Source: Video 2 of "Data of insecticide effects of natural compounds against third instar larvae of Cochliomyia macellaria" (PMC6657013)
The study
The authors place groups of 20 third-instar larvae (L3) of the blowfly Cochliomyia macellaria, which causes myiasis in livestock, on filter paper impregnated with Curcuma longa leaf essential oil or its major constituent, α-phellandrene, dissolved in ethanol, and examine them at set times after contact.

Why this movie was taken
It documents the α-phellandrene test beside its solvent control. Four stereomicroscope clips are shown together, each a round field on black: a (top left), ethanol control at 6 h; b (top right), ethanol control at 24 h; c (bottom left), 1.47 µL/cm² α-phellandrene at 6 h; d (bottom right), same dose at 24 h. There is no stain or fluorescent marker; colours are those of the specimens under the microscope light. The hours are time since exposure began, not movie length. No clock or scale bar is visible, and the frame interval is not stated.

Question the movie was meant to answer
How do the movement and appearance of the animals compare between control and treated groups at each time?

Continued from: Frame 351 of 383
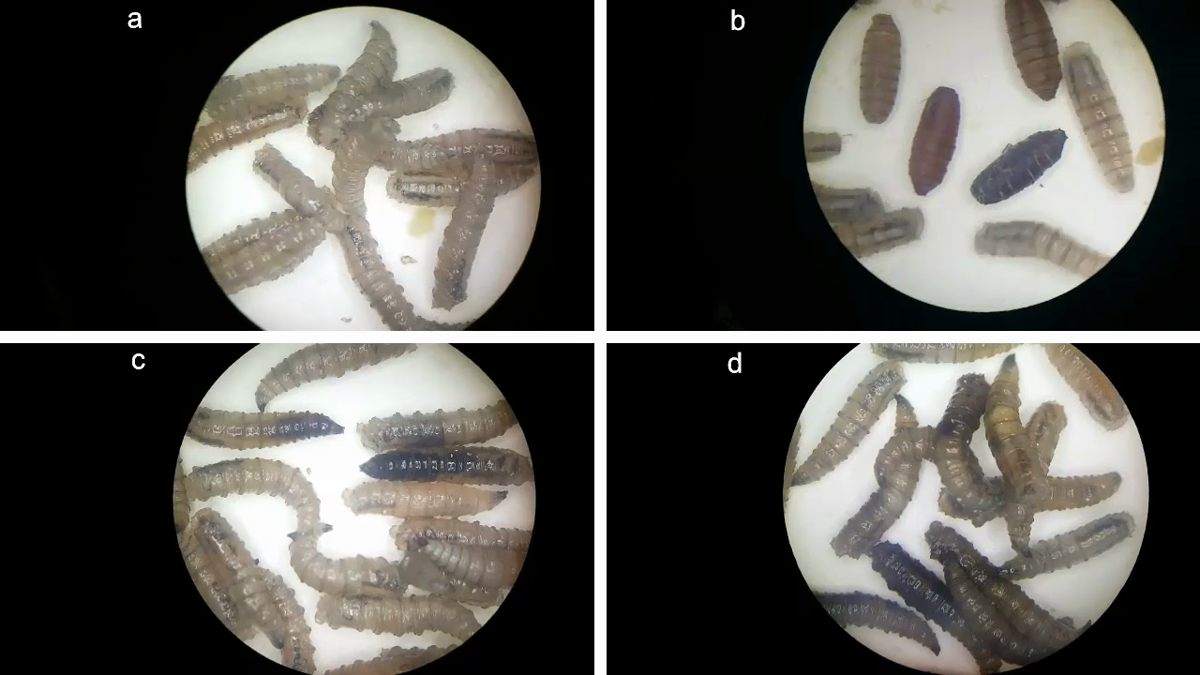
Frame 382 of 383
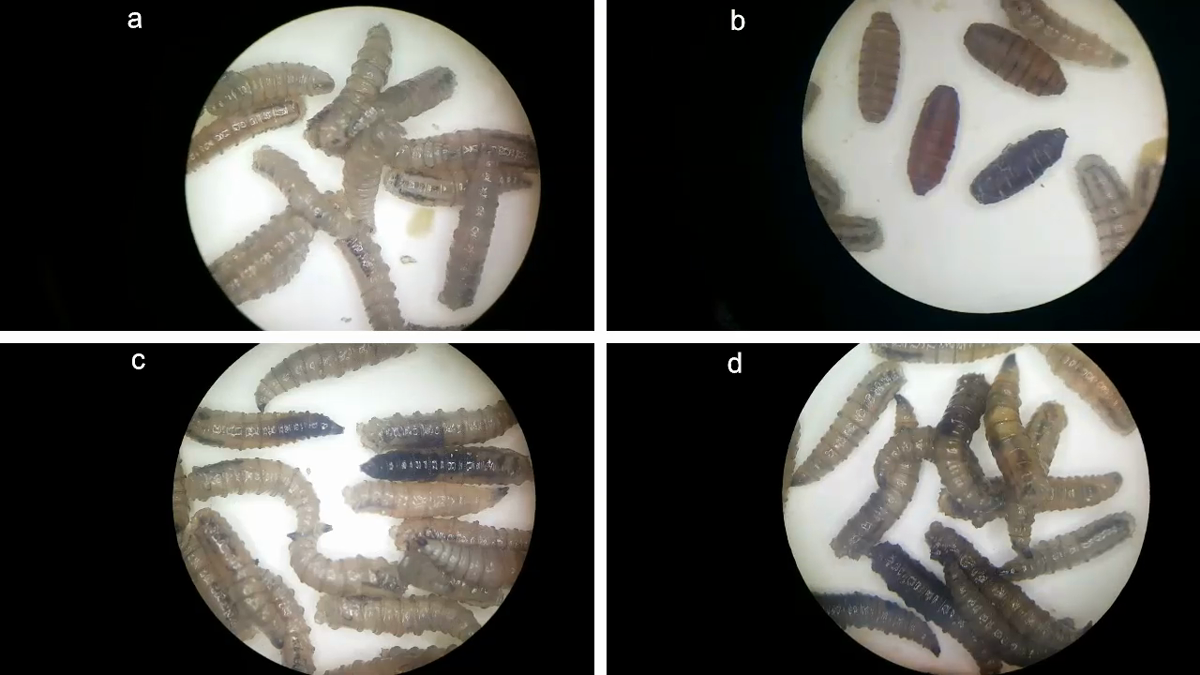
The two untanned 24 h control crawlers now leave the group head-first, their blunt rears with paired dark lines, probably tracheal trunks, trailing as the bodies draw toward the margin. One swings its rear up to the very dark barrel before withdrawing, and the barrel barely responds. Early on, the brown, ringed animal pivots steeply as one piece: the passing crawler has just moved off one end while another larva's blunt end meets the opposite end, a likely passive turn. It then stays put; a larva later stretches a pointed end in beside it. Four compact, unbending bodies remain, most likely puparia, though the very dark one is least certain.

In the 6 h controls, a pointed front in the upper cluster curves and blunts, and the central larva shortens.

At 6 h, the pale, dark-tipped treated larva holds nearly the same posture. At 24 h the tan edge larva rolls and shifts its tail a little, while the stubby neighbour it no longer touches stays still. Overall, most treated larvae are motionless and many are darkened, without barrels in view, which fits severe but incomplete motor failure. Paralysis and death remain inseparable in the still ones, and lack of barrels alone cannot show blocked pupariation, since some 24 h controls are larval too.

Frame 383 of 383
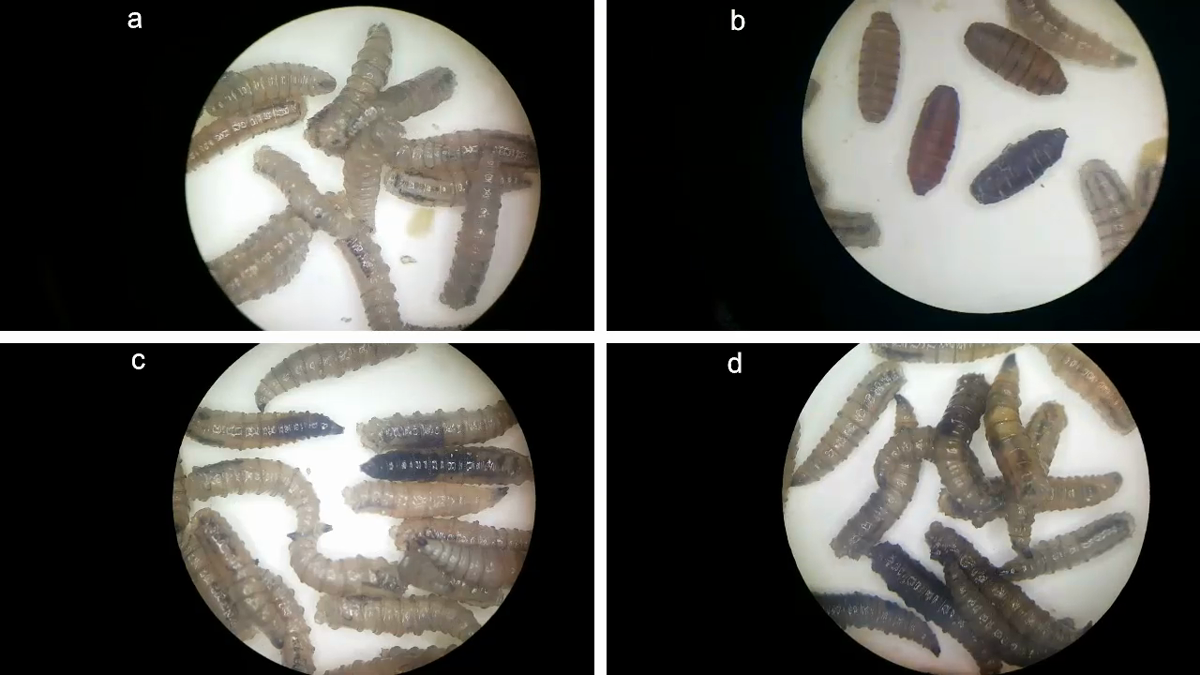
The untanned 24 h control larvae are still withdrawing under their own muscle power as the movie ends. Even across this single frame step, one larva at the margin draws its end further out of view, and the one with paired dark lines (probable tracheal trunks) slips slightly further outward. The four compact bodies do not move as these neighbours leave, as expected of rigid puparia, though one step is too short to test this. The 6 h controls hardly change.

The treated larvae show no change at either time, including the tan edge larva and the pale, dark-tipped one, so the case for residual contraction rests on the earlier intervals.

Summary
Maggots crawl by contracting body-wall muscles against pressurised haemolymph. At pupariation, the larval cuticle shortens and hardens into a rigid puparium. The four clips sample separate states; they do not follow one larva from 6 to 24 h.

The 6 h controls bend, shorten and extend throughout (frames 1–383). The 24 h controls mix pale, flexible larvae with four compact, tanned bodies present from frame 1. Larvae turn the reddish barrel without bending it (frames 25–74, about 40° in 287–336), and the very dark and brown, ringed bodies also swing as rigid pieces when touched (90–171, 344–355). All four are most likely puparia, the very dark one least certainly.

Treated animals stay long, many darkened, and none visibly crawls. Nearly all are still, with two clear exceptions. At 24 h the tan edge larva rolls, bends and swings its tail from the first frames onward (frames 1–382, largest at 231–351). At 6 h a pale, dark-tipped larva slowly raises and lowers its blunt end through about three-quarters of its body width, arching at frames 261–287 and straightening by 336; its dark tip stays visible. A stubby brown larva at 24 h also leans, but only while the edge larva touches it (about 130–336), so it is probably moved passively.

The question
The movie answers partly. Movement differs clearly: controls bend and extend at 6 h and crawl at 24 h (frames 313–382), while treated animals at both times hold nearly the same postures, apart from one mover in each clip. Appearance also differs. Controls at 6 h are fairly evenly pale, whereas treated larvae already include strongly darkened animals (frame 1). At 24 h controls include compact, probable puparia, while treated animals are long, bent or dark, with no clear barrels in view (frame 383). In the related blowfly Lucilia cuprina, the same dose was reported to darken the front end and reduce motility at 6 h, with darker dead larvae but some recovered motion at 24 h [PMC6251368].

The movie cannot separate paralysis from death, delayed from blocked pupariation, or recovery from never having been paralysed. Stillness alone cannot identify treatment damage, since puparia are also still. Partial fields without counts or visible replicates prevent estimates of effect size.

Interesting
1. Contraction without crawling. The treated edge larva bends and swings but never travels, so muscle works after coordinated peristalsis fails, or is recovering first. Confidence is fairly high that it contracts, moderate about the cause, because its head is out of view. Motor-nerve and muscle recordings, touch tests and repeated filming of marked larvae on clean paper could separate neural, muscular and cuticular causes and reveal recovery.

2. Darkening may not coincide with loss of movement. At 6 h some pale larvae are still, while the dark-tipped one moves. Motor failure and melanisation could have different causes. Confidence is low to moderate: that tip might include normal mouthparts. Time-lapse from first contact, with histology and phenoloxidase inhibition, would show their order and whether darkening marks injury.

3. Control barrels differ in colour. The brown, reddish and very dark bodies could be successive tanning stages, individual variation or, for the very dark one, an abnormal animal. A separate 24 h solvent control from the same study also holds pale brown, reddish and near-black barrels, which favours a normal series. Confidence is moderate to high that most are puparia and low to moderate about the cause of the colours. Tracking individuals through pupariation, dissection and scoring adult emergence would test this.

